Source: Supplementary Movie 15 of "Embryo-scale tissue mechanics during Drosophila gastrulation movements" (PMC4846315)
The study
The authors film whole Drosophila embryos during early gastrulation with multiview light-sheet microscopy (MuVi-SPIM), and use mutants and an infrared laser to test how different regions of the epithelium interact.

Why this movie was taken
It is one of a series in which tissue is fixed at different positions around the embryo. A femtosecond infrared laser cauterises cells along a line parallel to the head-tail axis, presumably fusing them to the immobile vitelline membrane. Here one line was made on each side, approximately in the middle of each lateral cell sheet; the exposed sites are very bright. Grey shows cell outlines (membrane marker Gap43::mCherry). The single panel is a cylindrical projection (unrolled embryo surface): the head-tail axis is horizontal, the circumference vertical. Labels: D, dorsal (top and bottom, the same tissue shown twice); LL and LR, the two lateral sides; V, ventral. The printed clock runs from -0.61 to 40.19 min, with zero a reference point in early gastrulation. A scale bar is drawn; its length is not stated for the movie.

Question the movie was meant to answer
How do the cells in the different regions behave over time when both lateral sheets are fixed at this position?

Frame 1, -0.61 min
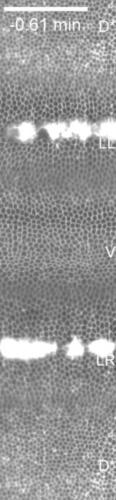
The system is the Drosophila blastoderm just after cellularisation: a single closed epithelium around the yolk, with no cell layer beneath it, so each region's movement must be accommodated by its neighbours. Dorsal-ventral patterning has already assigned different behaviours to the regions. From other work, ventral mesoderm cells expressing Twist and Snail activate Rho and apical myosin II, constrict their apices and fold inward. The lateral ectoderm then shifts ventrally with little change in cell shape, while dorsal cells flatten and stretch.

The cauterised lines interrupt this mechanical chain. If they hold to the vitelline membrane, the mesoderm can draw only on the lateral tissue ventral to each line, and dorsal cells should be shielded from its pull. The test is whether that strip yields enough for the mesoderm to internalise.

At present the sheet is still before furrowing. Gap43::mCherry outlines a continuous mosaic of small polygonal cells across the ventral midline, with no groove and no obvious band of constricted apices. Cells next to the burns keep recognisable outlines, so damage looks local, and they show no strong stretching toward the ventral side. Both lines have gaps, so anchoring may be incomplete there; attachment itself can be judged only once the tissue starts to pull.

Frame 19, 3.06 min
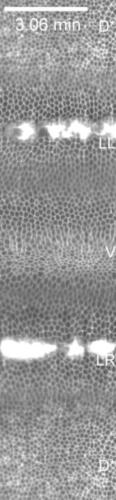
The mesoderm has begun to contract, but it has not yet folded. Over about three and a half minutes, apices in the ventral band become smaller and their Gap43::mCherry outlines crowd together, gradually at first and most clearly after about 1.8 min. Shrinkage is uneven: some broad apices persist among narrowed neighbours, which fits the asynchronous, pulsed constriction known from other work, probably driven by apical myosin II.

On the LL side of the ventral midline, cells lengthen around the circumference into narrow strips, while those across the midline stay small and compact. The strips are probably mesoderm cells pulled toward more strongly constricting neighbours, though joining of camera views could exaggerate this asymmetry.

The flanks already give a little. Cells bordering the band move ventrally by about one cell diameter on the LR side and less than half of one on the LL side, while the mesoderm narrows around the circumference by roughly 15%. Both burn lines hold their position under this still light load, and dorsal cells show no clear stretching. So far, shape change within the mesoderm and its nearest neighbours seems to absorb the contraction.

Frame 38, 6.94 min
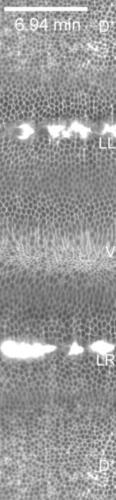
The mesoderm keeps contracting but still has not folded, so tension seems to be building faster than tissue can be brought in. Across the ventral midline the small apices crowd further, and their Gap43::mCherry outlines become hard to separate. On the LL side the mesoderm cells stay drawn out as long, thin strips around the circumference, with no sudden slip. A few wider apices persist among them, as expected if constriction stays uneven.

The lateral ectoderm is being drawn in by stretching, not by sliding as a sheet. Since the start, cells bordering the mesoderm have advanced ventrally by about one cell diameter on the LL side and two on the LR side, whereas cells close to either burn have hardly moved ventrally. The tissue between anchor and mesoderm has therefore lengthened around the circumference by some 15%, and cells beside the compact band on the LR side look elongated toward it. Both flanks are under pull, and the mesoderm has narrowed by about 30%.

Both burn lines stay in place under this load, which strengthens the case for anchorage. Dorsal cells remain small and unstretched, consistent with shielding, although their normal stretching may simply come later. Whether the fixed flanks delay or prevent furrowing remains open.

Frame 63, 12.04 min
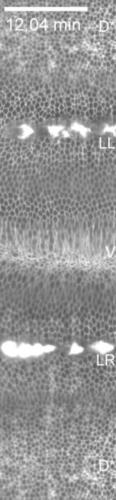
The mesoderm is in a prolonged tug-of-war: it keeps contracting, and the anchored flanks yield only by stretching, too little for it to fold. Across the midline the constricted apices pack into a narrower, denser band of Gap43::mCherry, and the mesoderm is now about 40% narrower around the circumference than at the start. On the LL side, even apices that had stayed broad are drawn into long strips, suggesting that they yield passively to stronger neighbours. The change is gradual, with no sudden slip or inward collapse.

Strain also reaches farther. A row or so of formerly rounded cells bordering the strips becomes elongated, and the ectoderm between mesoderm and anchor has lengthened by some 20–25%, with its ventral edge advanced by about one and a half cell diameters on LL and two on LR. Both burn lines hold and dorsal tissue is not stretched around the circumference, so the anchors still appear to bear the load. Dorsal to the LR burn, a faint line running around the circumference has appeared, perhaps where the sheet begins to buckle.

In an uncauterised embryo of the same study the mesoderm is already folding at about 9 min, and with burns placed dorsally the furrow has closed by about 12 min. Invagination is therefore delayed or blocked here, probably by the position of the anchors rather than by cauterisation itself. A shallow indentation could still be hidden in this surface projection.

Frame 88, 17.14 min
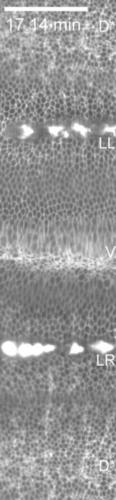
The mesoderm is still winning ground slowly against its anchored flanks. Over these five minutes it narrows from about 60% to a little over half of its starting width around the circumference. The LL ectoderm bordering it advances by about another cell diameter, its largest step so far, which brings both flanks to about two and a half. Across the midline the compact band turns uneven, its Gap43::mCherry signal gathering gradually into bright clumps and a thin, broken line. These are probably the most constricted apices, with membrane crowded or folded at their surface, and perhaps a shallow crease. The flanks have not met over a furrow, whereas an uncauterised embryo of the same study has closed its ventral midline by about 16 min. This strengthens the case that internalisation is blocked here rather than briefly delayed.

The flanks pay for this advance by deforming. Both burn lines hold, so the ectoderm between them and the mesoderm is now about 30% longer around the circumference, and its cells are modestly elongated. The pull therefore reaches as far as the anchors.

Dorsal cells do not draw out appreciably around the circumference, and their outlines become patchier. Their small shift is along the head-tail axis, opposite to that of the ventral and lateral tissue, by less than half a cell diameter each way. This may be the start of germband extension.

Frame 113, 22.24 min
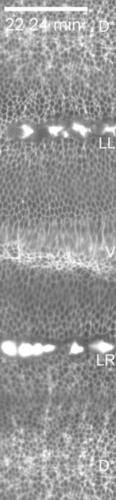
The mesoderm has reached stalemate: its circumferential width stops shrinking at about half the starting value, and no fold forms. The dense midline band of Gap43::mCherry opens into a mesh of small, separable apices, and the thin line running through it breaks up. That line was therefore probably crowded surface membrane rather than a deepening crease. The flanks have not moved back, so this opening is not yet a retreat of the whole tissue. The mesoderm lengthens slightly along the head-tail axis instead, which may spread the apices apart. Some loss of apical myosin tension could add to it; a membrane marker cannot separate the two.

On the LL side the mesoderm cells remain long, though some outlines spread apart. The band also bows toward LR at one end, perhaps because pull and resistance differ along the head-tail axis. Both burn lines hold, with the ectoderm ventral to them stretched by 30–40%. A dark gap begins to open along the ventral edge of the LR line, probably where tissue is dragged away from, or dips beside, the anchor.

Ventral and lateral tissue keeps creeping along the head-tail axis while tissue near the dorsal midline creeps the opposite way, each by about half a cell diameter or less. This opposed flow is expected of germband extension. Dorsal tissue on the LL side starts to lengthen slightly around the circumference.

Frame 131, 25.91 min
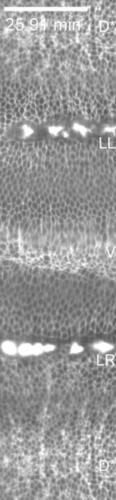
Germband extension now appears to be under way around a mesoderm that is still on the surface. Between the burns, mesoderm and lateral ectoderm move together along the head-tail axis by about half a cell diameter or more in under four minutes, while tissue near the dorsal midline moves about as far the opposite way. An uncauterised embryo of the same study shows the same opposed flow, with the ventral side moving toward the posterior. From other work, the polarised cell intercalation behind extension proceeds even in twist mutants that do not internalise mesoderm (PMC11081494), so this flow need not mean that folding has succeeded.

The mesoderm's contraction is at its turning point. Toward one end the dense band of Gap43::mCherry opens into a looser mesh, while toward the other it stays crowded. The band runs obliquely, probably because contraction and resistance differ along the head-tail axis. Circumferential width increases only slightly. On the LL side the mesoderm cells remain long, thin strips, and the ectoderm beside them barely moves.

Both burn lines hold. Cells just ventral to the LL line are now clearly elongated around the circumference, as though held at the anchor and pulled from the mesoderm side, and the dark gap ventral to LR deepens. Dorsal tissue on the LL side has lengthened around the circumference by nearly 15%; that on LR has changed less.

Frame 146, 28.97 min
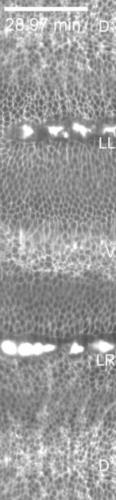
The mesoderm is now relaxing more broadly, and it still has not folded. Near the ventral midline, the crowded Gap43::mCherry band gradually loosens into a mesh of larger, rounder, separable apices. Toward the LL side, the long strips become less continuous and some cells regain rounded outlines. The mesoderm widens from a little over half to about two thirds of its starting circumference, and the ectoderm bordering it on the LR side retreats by about half a cell diameter. The band remains oblique.

One likely cause is falling apical actomyosin tension, which would let both the constricted apices and their stretched neighbours recover. In other work, inhibiting Rho1 during apical constriction makes the constricted cells relax and stretched flanking cells recoil (PMC8896829). Here the stretched flanks shorten as the mesoderm widens, as expected of such recoil. Mesoderm cells normally divide soon after internalising, so rounding before mitosis could contribute, but I cannot identify any divisions. One bright membrane cluster strengthens near the midline, perhaps folded surface membrane or locally persistent constriction.

Both burn lines hold, and cells ventral to the LL line stay elongated. The opposed head-tail flow is near its fastest, with ventral tissue and dorsal midline tissue each moving over half a cell diameter. Dorsal tissue on the LL side continues to lengthen around the circumference while shortening along the head-tail axis. Because ventral pull is falling, this dorsal stretching is unlikely to be caused by it. The mesoderm is passing its opportunity to fold here.

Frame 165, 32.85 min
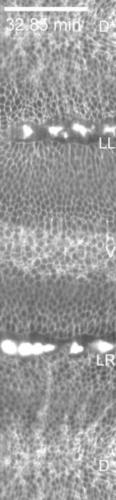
The mesoderm is losing its contracted state across most of the ventral band, yet it stays on the surface. The crowded Gap43::mCherry line along its LR border breaks up, and the band widens into a mesh of larger, rounder apices, most clearly near the midline. It recovers to over 80% of its starting circumference. The bright cluster near the midline persists and is carried along the head-tail axis with its neighbours, so it is a stable patch of crowded membrane. On the LL side the long strips shorten and some cells round up, although others stay stretched, so recovery is incomplete.

The lateral ectoderm shortens as the mesoderm widens, and its ventral edges retreat by about half a cell diameter on each side. Elastic recoil of stretched flanks, convergence during germband extension and falling apical myosin tension could all contribute; without a myosin signal I cannot rank them. A few mesoderm cells look enlarged and round, which fits mitotic rounding, but I cannot follow a clear division.

Both burn lines hold. Cells just ventral to the LL line are still drawn out toward it, and dark gaps border the ventral side of both lines. Ventral and dorsal tissues keep moving in opposite head-tail directions, each by roughly half a cell diameter or more. Dorsal to the LR burn, the line around the circumference becomes more continuous and an oblique line appears nearby, perhaps shallow folds. Dorsal tissue has shortened along the head-tail axis, most on the LL side, so compression is a plausible cause.

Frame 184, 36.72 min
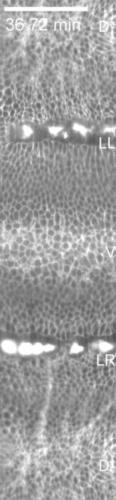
The mesoderm continues to relax into a surface epithelium instead of folding. Over nearly four minutes its apices gradually enlarge and round up, the band regains about its starting circumference, and the crowded Gap43::mCherry along the LR border gives way to a ragged transition into the ectoderm. Falling apical myosin tension remains a likely cause, helped by the shortening flanks, whose ventral edges move back by about another cell diameter. Many round apices would also fit cells preparing to divide, but I see no clear division.

Relaxation is uneven. The midline cluster stays bright, and drawn-out outlines persist nearer LR. Membrane is probably crowded where small apices persist between enlarging neighbours, though clustered cell rearrangement is possible.

The tissue does not simply return to its starting shape: mesoderm and adjoining ectoderm are now nearly 20% longer along the head-tail axis than at the start, as expected if germband extension proceeds with the mesoderm left outside. The flow itself is slowing.

Both burn lines hold, and cells just ventral to the LL line remain strongly elongated around the circumference, so some tension may still reach that anchor. Dorsal to LR, the transverse line sharpens and extends toward the dorsal midline, and the oblique line also becomes clearer. This fits shallow dorsal folding under head-tail compression, independent of mesoderm invagination. Dorsal tissue on the LL side is by now stretched by about a quarter around the circumference.

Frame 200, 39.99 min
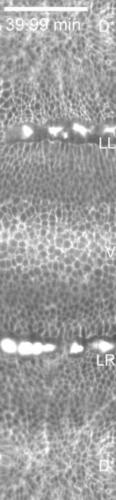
The mesoderm approaches the end of the recording as a relaxed epithelium that is still on the surface. Its apices keep enlarging and rounding, most clearly near the midline, and the bright Gap43::mCherry cluster there fades after about 38.5 min into separate outlines, as expected if crowded membrane spreads when apical tension falls. Enlarged cells now also appear among the formerly small, rounded rows on the LL side, while some neighbours stay elongated. A few cells are markedly larger and rounder than the rest, so mitotic rounding remains plausible, but I can follow no clear division.

The lateral ectoderm has given back nearly all of its ventral advance: its inner edges lie within about half a cell diameter of where they started. The mesoderm is slightly wider around the circumference than at the start and over 20% longer along the head-tail axis, so the late movement of this tissue is extension, not internalisation.

Dorsal to LR, the transverse line stays distinct until about 38 min, then fades within roughly two minutes, while the oblique line persists. Small cells cover the site afterwards, so the line was probably a shallow, transient buckle that flattened. A second line sharpens dorsal to LL, so dorsal strain may be shifting.

Both burn lines hold, and cells just ventral to LL stay elongated. With both flanks fixed here, the mesoderm constricted and stretched its neighbours but did not visibly internalise, probably because the anchored lateral tissue could stretch but not follow.

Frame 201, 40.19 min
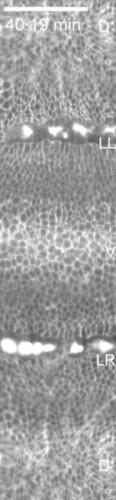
The ventral epithelium did not visibly change in these last 12 seconds. The same large, round mesoderm apices near the midline keep their neighbours and their Gap43::mCherry outlines, apart from frame-to-frame flicker. The few cells still elongated around the circumference, on the LL side and just ventral to the LL burn, also keep their shape. Relaxation is therefore slow, taking minutes, with no sudden recoil or late inward collapse. That fits a gradual fall in apical myosin tension better than an abrupt tear or release from an anchor, although so short an interval is a weak test. Two large apices lie side by side near the midline, but neither divides here, so mitotic rounding remains a guess.

Both burn lines still hold, and the recording ends with the mesoderm uninternalised. It cannot show whether these cells would later divide, enter the interior or stay at the surface.

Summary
The gastrula is one closed epithelium, so mesoderm can normally fold inward only if neighbouring tissue follows. From other work, apical myosin II drives this constriction. Here, both burn lines stayed in place throughout. From about 2 min, ventral apices shrank and their Gap43::mCherry outlines crowded together, and mesoderm cells on the LL side were stretched into circumferential strips. By 17–22 min the mesoderm had narrowed to about half its starting circumference. The ectoderm beside it had advanced by two to three cell diameters, but only because the tissue between it and the anchors stretched by 30–40%.

Contraction then stalled. From about 26 min the mesoderm widened again, the lateral ectoderm shortened and retreated, and by 33–40 min large, rounded cells occupied the ventral surface, with no furrow seen. Falling myosin tension, recoil of stretched flanks, tissue convergence and mitotic rounding could all contribute. Meanwhile ventral and lateral tissue flowed along the head-tail axis and dorsal midline tissue the opposite way, clearest from about 22 to 33 min, as in germband extension. Dorsal tissue, most clearly on the LL side, lengthened around the circumference by about a quarter late in the movie, and transient lines formed there.

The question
The movie answers it largely. With both lateral sheets fixed mid-way, mesoderm cells still constrict and stretch their neighbours (12.04 min), hold at the surface (22.24 min) and then relax there (32.85 and 40.19 min). Lateral cells ventral to the burns are stretched between mesoderm and anchor, and their advance is almost wholly reversed. Dorsal cells are not drawn ventrally during contraction; their stretching comes mainly after ventral pull has peaked, so something else probably drives it. Head-tail extension proceeds although the mesoderm stays outside. This supports the idea that mesoderm internalisation needs lateral tissue free to move. In the same study an uncauterised embryo closes its ventral midline by about 16 min and one with dorsal burns by about 12 min, so cauterisation alone does not stop folding.

Limits remain. This is one embryo, a surface projection could hide a shallow indentation, and neither force nor myosin was measured.

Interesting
First, contraction was lopsided: the dense band lay toward LR while long strips formed on LL, and LR ectoderm advanced earlier than LL ectoderm before both reached similar distances. Unequal stiffness or anchoring could cause this, or the mesoderm may break symmetry under load. The asymmetry is clear, its cause uncertain. Repeating with matched burns, imaging myosin and measuring recoil after small cuts on each side would test this.

Second, the mesoderm abandoned contraction and its surface cells became large and round while the tissue extended along the head-tail axis. A developmental clock might end contractility and start mitosis whether or not folding succeeds, or germband extension and flank recoil might pull the mesoderm open. Relaxation and extension are fairly certain, mitosis a guess. Histone and myosin markers, with and without String (Cdc25), would separate these.

Third, cells just ventral to the LL burn were elongated toward it from about 26 min and stayed so at 40 min, although the mesoderm had relaxed, and dark gaps bordered the ventral side of both burns. Wound contraction or residual tissue tension could explain this. I am fairly sure of the elongation and unsure of its cause. Imaging actomyosin at burn margins and cutting beside them would help.

